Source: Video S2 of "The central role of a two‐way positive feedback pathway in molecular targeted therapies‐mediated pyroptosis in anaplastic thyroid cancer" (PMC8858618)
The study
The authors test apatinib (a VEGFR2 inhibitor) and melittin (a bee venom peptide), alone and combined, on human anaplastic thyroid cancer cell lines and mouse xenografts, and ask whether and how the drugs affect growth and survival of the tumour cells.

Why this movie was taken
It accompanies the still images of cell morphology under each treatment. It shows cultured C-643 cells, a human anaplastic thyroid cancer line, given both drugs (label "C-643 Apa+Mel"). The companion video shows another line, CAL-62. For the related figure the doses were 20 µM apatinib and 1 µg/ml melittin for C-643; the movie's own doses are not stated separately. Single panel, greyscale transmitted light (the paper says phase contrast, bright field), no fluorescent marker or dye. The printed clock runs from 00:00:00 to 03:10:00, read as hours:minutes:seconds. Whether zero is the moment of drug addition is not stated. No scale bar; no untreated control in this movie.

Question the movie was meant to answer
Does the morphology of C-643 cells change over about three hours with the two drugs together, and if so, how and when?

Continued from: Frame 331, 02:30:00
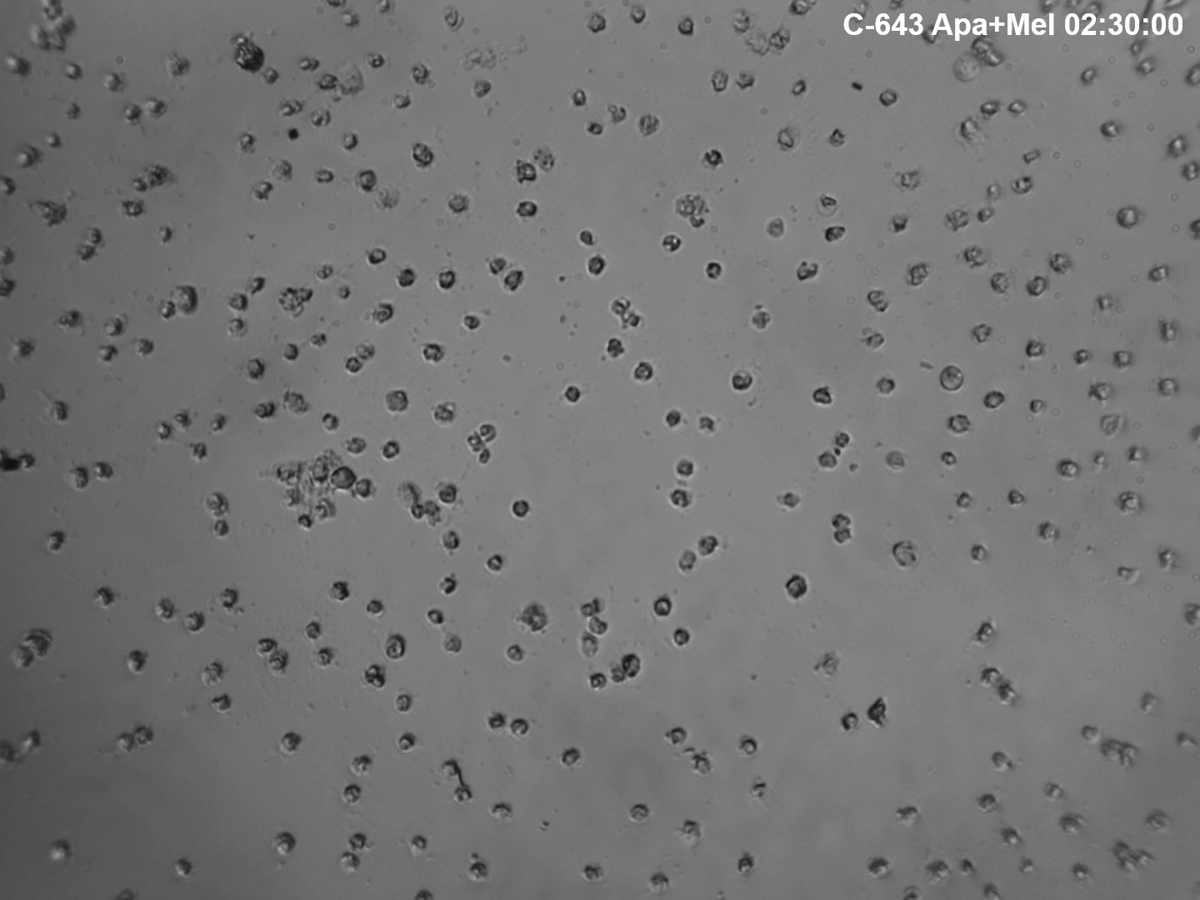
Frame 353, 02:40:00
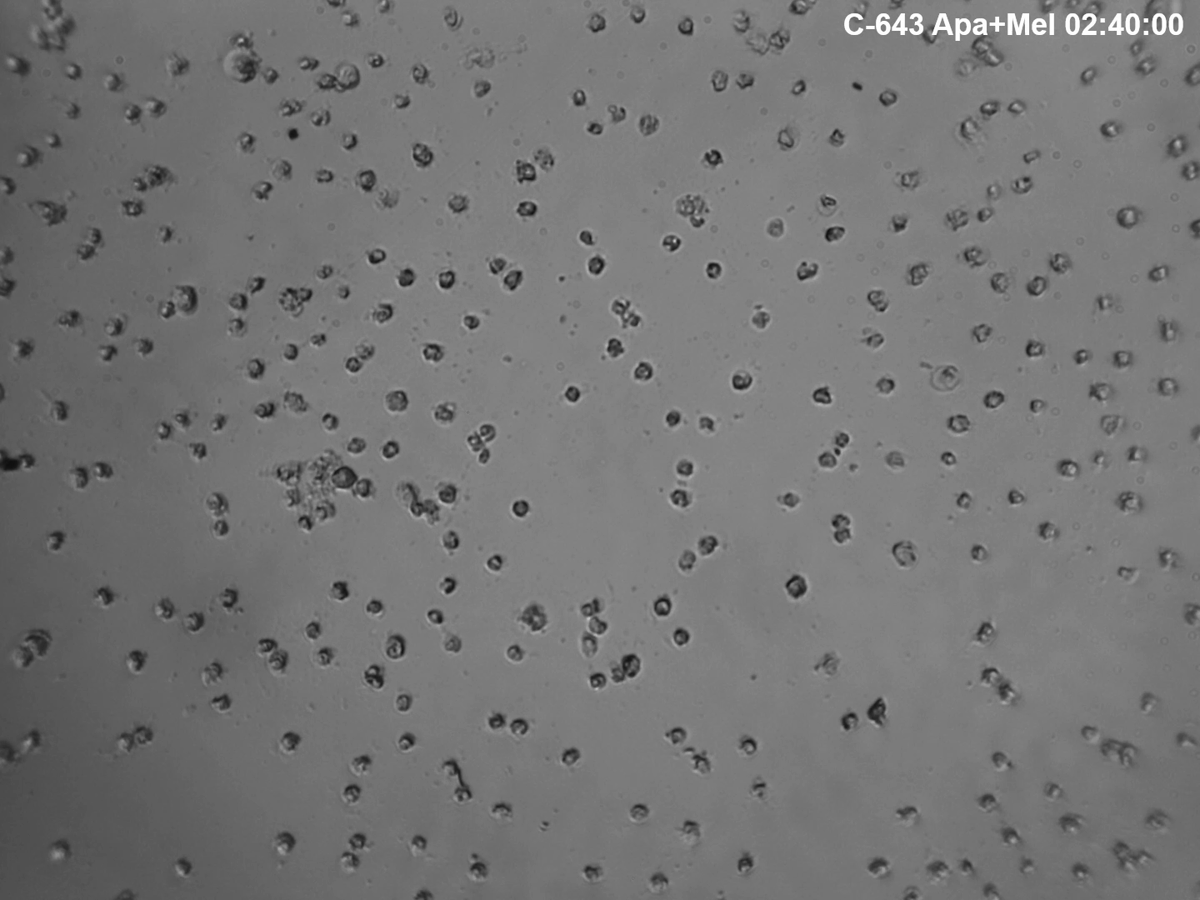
The longest-lasting C-643 holdout right of centre has now failed. It has become a broader, faint disc with granular contents and no strong rim, while its neighbours keep their contrast. This follows its widening over the previous twenty minutes: water probably entered slowly until the damaged membrane let cytosol escape. At upper left, a large, dark, granular cell has put out a clear balloon beside its denser body within ten minutes, so its membrane has probably lifted off the cortex under internal pressure. This cell had already turned rough half an hour earlier, so its membrane could still balloon after collapse. Melittin could drive both changes, but so could a regulated lytic pathway, and no dye separates them.

A ragged, pale cell near the ballooned one has become rounder with a clearer edge, so rounding has not quite ended. At upper right, the pale sphere that rounded by 02:10 has shrunk to a small, grainy remnant in the same place.

The holdout in the left cluster still keeps its dark outline, so susceptibility remains uneven. Most remnants are unchanged, and none respreads.

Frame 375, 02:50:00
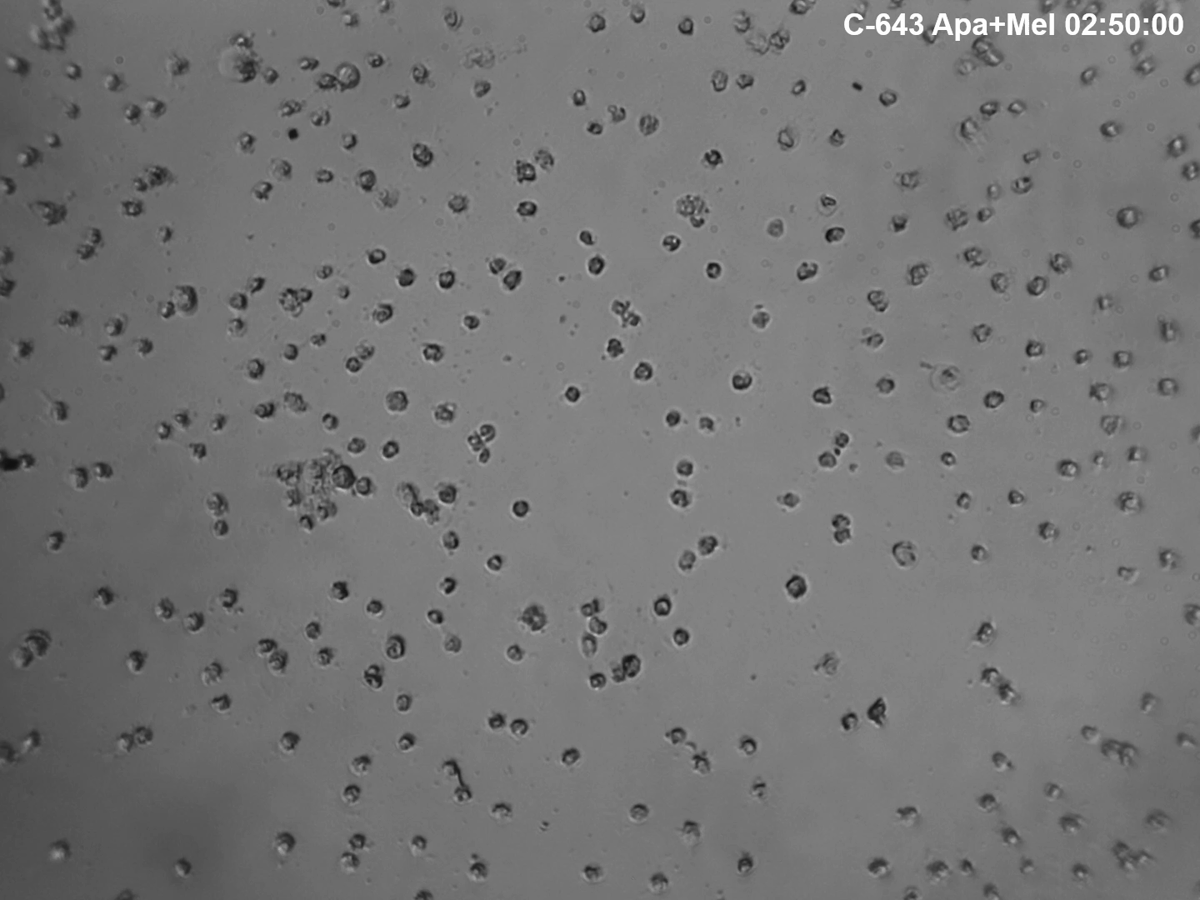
The C-643 culture has nearly run out of cells that can still change, and most collapsed remnants keep their shape and place. With no visible contraction, fragmentation or respreading, collapse again looks terminal.

The former holdout right of centre is still emptying. Its broad outline has faded further around a small granular core, while neighbouring remnants keep their contrast. A membrane that no longer retains cytosol, leaving the nucleus and attached cytoskeleton behind, would explain this ghost, but no dye identifies the core or confirms leakage. The slow fading suggests that a cell can go on losing material after its rim fails abruptly.

At upper left, the clear balloon remains beside its denser body and looks slightly broader, so this blister has outlasted at least one sampling step. Continued water entry with membrane lifted off the cortex is probable; melittin lesions or regulated pores could drive it. The left-cluster holdout remains round and dark-rimmed, still without clear failure.

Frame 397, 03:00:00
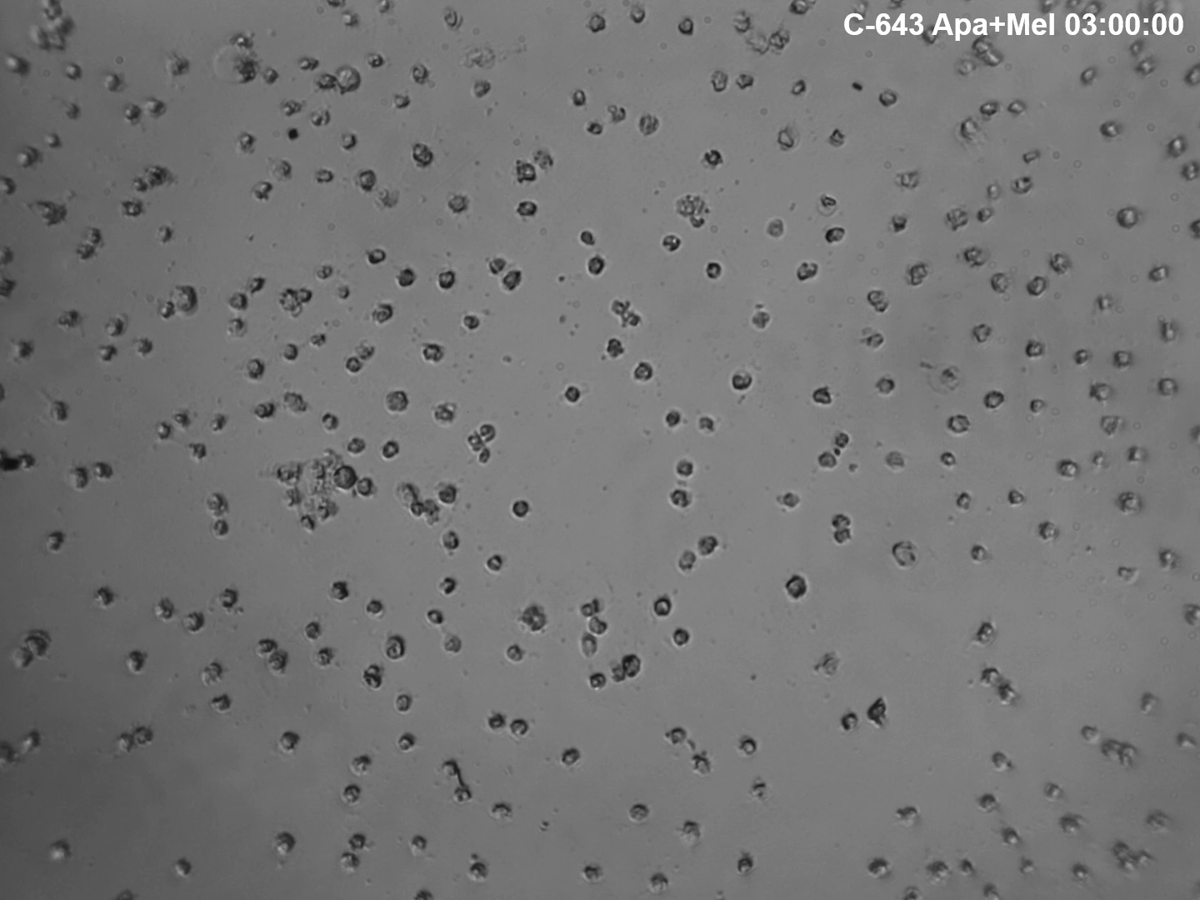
The C-643 culture has almost stopped changing, as expected once nearly every cell has lost the membrane integrity, adhesion and active contraction needed to alter its shape. Across the field the remnants keep their form and place, and none visibly fragments or respreads.

At upper left, the ballooned cell's clear blister is still present but has lost contrast, leaving a faint, thin-edged bubble beside the dense body. The blister membrane has probably become leaky, so its contents are equilibrating with the medium; thinning of the fluid inside without rupture is also possible. The early balloon above the left-hand cluster behaved alike, fading beside a dense body for more than an hour, so such blisters may be left standing when no working cortex remains to retract them.

The ghost right of centre has faded only slightly more around its granular core, so most of its loss is probably over. The left-cluster holdout remains round and dark-rimmed, which suggests, but does not prove, a membrane that still holds.

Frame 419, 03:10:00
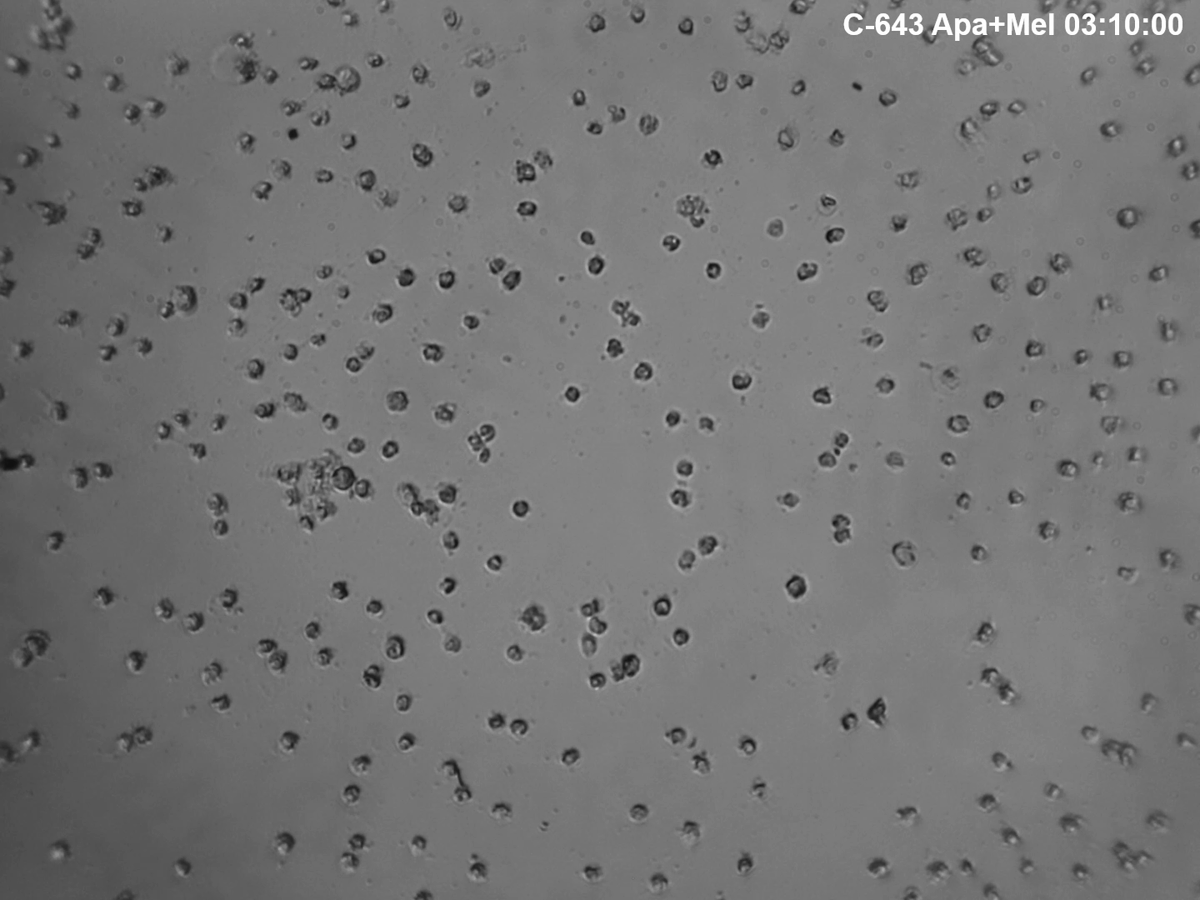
The C-643 culture has reached a near-standstill, probably because few cells still have a working membrane, cortex and adhesion with which to change shape; none of these is measured here. Across the field, remnants keep their shape and place over these ten minutes, and none visibly fragments or respreads.

The ghost right of centre still loses a little of its outline around the granular core, so its emptying is slow to finish. The upper-left blister remains a faint bubble beside its dense body, and the left-cluster holdout stays round and dark-rimmed, so it may still be sealed.

Over three hours, then, the cells change shape within ten minutes, round up, in some cases after flattening, and collapse one by one. Collapse is already common by 00:30 to 00:40; about half of the isolated remnants have their lasting form by 00:50 and about nine in ten by 01:40, with stragglers following. Collapse typically leaves about two thirds of the previous outline area. Abrupt rim loss, still remnants and occasional ballooning favour lytic death, through melittin lesions, regulated pores or both. Without a dye, an untreated control or single-drug cultures, the movie cannot prove this or separate apatinib's contribution.

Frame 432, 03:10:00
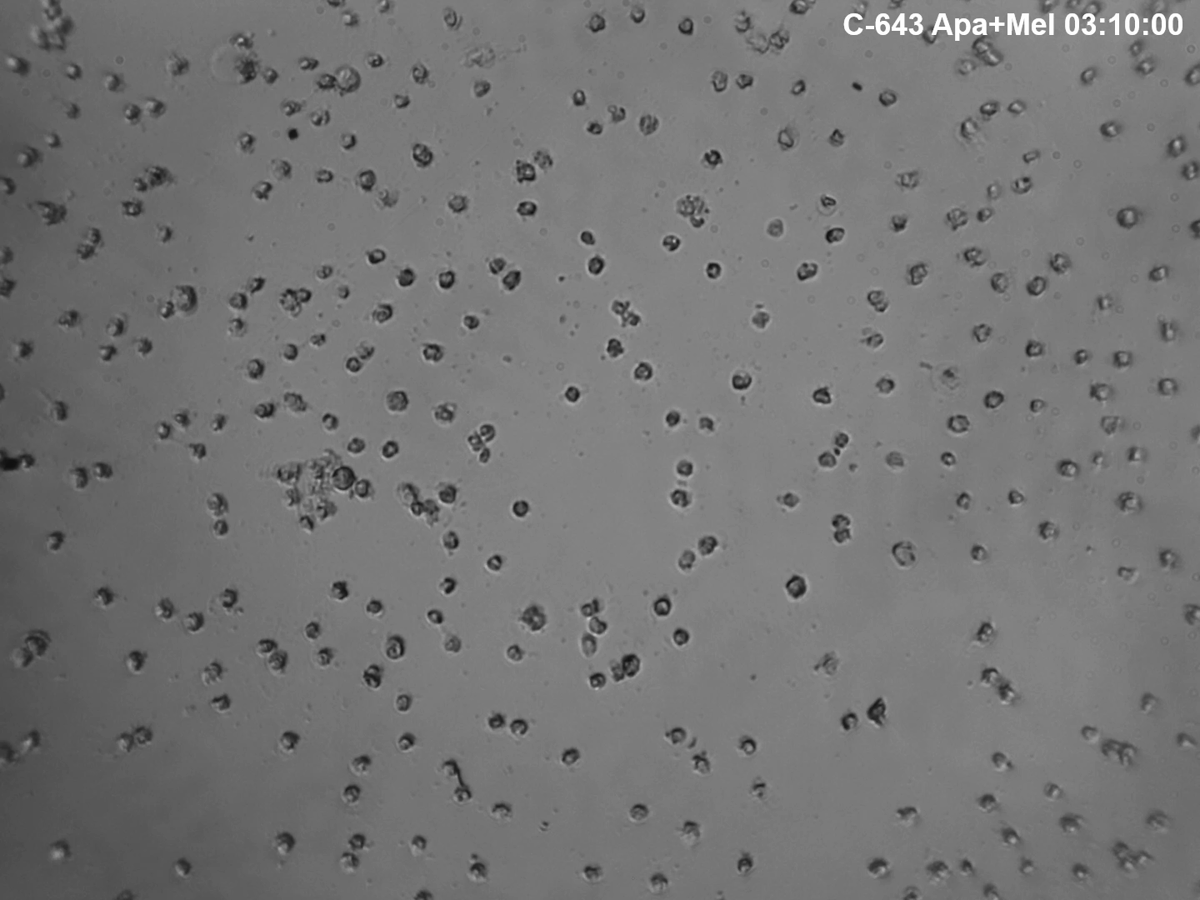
The C-643 culture shows no new behaviour here: the clock still reads 03:10:00 and every cell matches its previous outline, so this is almost certainly the same moment held on screen. It therefore adds no evidence that the cells have stopped changing; that rests on the earlier intervals, in which most remnants kept their shape and place.

The final state stands as described, with mostly small, rough remnants, the faint blister at upper left, the emptied ghost right of centre and the dark-rimmed holdout in the left cluster. Membrane failure remains the probable reason, but whether the holdout would also fail, and whether melittin lesions or regulated pores did the damage, stays open.

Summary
C-643 cells normally stay spread through integrin adhesion and actin tension, and hold their volume with ion pumps behind an intact membrane. Melittin can permeabilise membranes; apatinib blocks VEGFR2 survival signalling, which usually acts more slowly. At clock zero many cells were already compact or spiky and a minority flat. By 00:10 to 00:20 many had become smoother and rounder, with little overall gain in outline area. From 00:20 to 00:40 three things ran together: clear caps rose on a few cells, some compact cells flattened into pale ragged sheets, and the first broad wave collapsed into small rough bodies. The rest followed individually; many flattened cells rounded again before collapsing, and some swelled into pale discs first. Among isolated remnants, about half had their lasting form by 00:50 and about nine in ten by 01:40. Collapse typically left about two thirds of the previous outline area. Late cells rounded until about 02:40. The long-lived sphere right of centre widened by about a fifth from 02:10 to 02:30, failed by 02:40 and was a faint ghost at 03:10. By then nearly all cells were static remnants, and none respread after collapse. Failure of the membrane barrier probably explains this sequence.

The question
Yes: C-643 morphology changes strongly in this culture. Rounding is evident by 00:10, collapse is common by 00:30 to 00:40, most isolated cells have collapsed by about 01:00 to 01:10, and little changes from 02:50 to 03:10. The movie answers how and when clearly at the level of shape, but only partly as a drug effect. Without an untreated control, single-drug cultures or a known addition time, it cannot assign the change to the combination or give true latency. The companion CAL-62 movie, with the same drug pair, starts with far more spread cells and also ends in small remnants, so it repeats the outcome but is not a control. In gastric and colorectal cancer lines melittin alone needed 11 to 14 µg/ml to kill half the cells in four hours (PMC6797111), well above the 1 µg/ml of the related figure here, so lysis by melittin alone should not be assumed. Abrupt rim loss, pale swelling, balloons and motionless remnants favour lytic death over classical apoptosis. Shrinkage alone does not decide, since melittin-killed cells that took up propidium iodide were also smaller in that study, and no dye reports leakage here. The death pathway remains unproven.

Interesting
Cells fail on individual schedules. About half have collapsed by 00:50, while a dark-rimmed sphere in the left cluster persists at 03:10. Each cell may have its own damage threshold, set by membrane repair, lipid composition or local melittin dose. The spread in timing is certain, the cause a guess. Single-cell calcium and propidium iodide imaging, with repair blocked by calcium removal, would test it.

Some compact cells flatten into ragged sheets between 00:10 and 00:40, round up again, and only then collapse, several of them late. They may be spreading actively with working actin, or sagging because the cortex has gone slack. Confidence in the sequence is high for cells in and above the left cluster and one at right, low in the cause. Labelled actin, with and without an actin inhibitor, would separate the two.

Clear blisters differ in lifetime. Those near the lower centre deflate by 00:40, a cap left of the upper centre lasts from about 00:20 to 00:50, and a balloon above the left cluster fades slowly from about 00:20 to 01:40, like the one formed at 02:40. Lifetime may depend on whether a working cortex remains to retract the membrane. Confidence is low, as few cells show this. Faster imaging of labelled actin and membrane, with a dextran leak probe, would distinguish retraction from bursting.

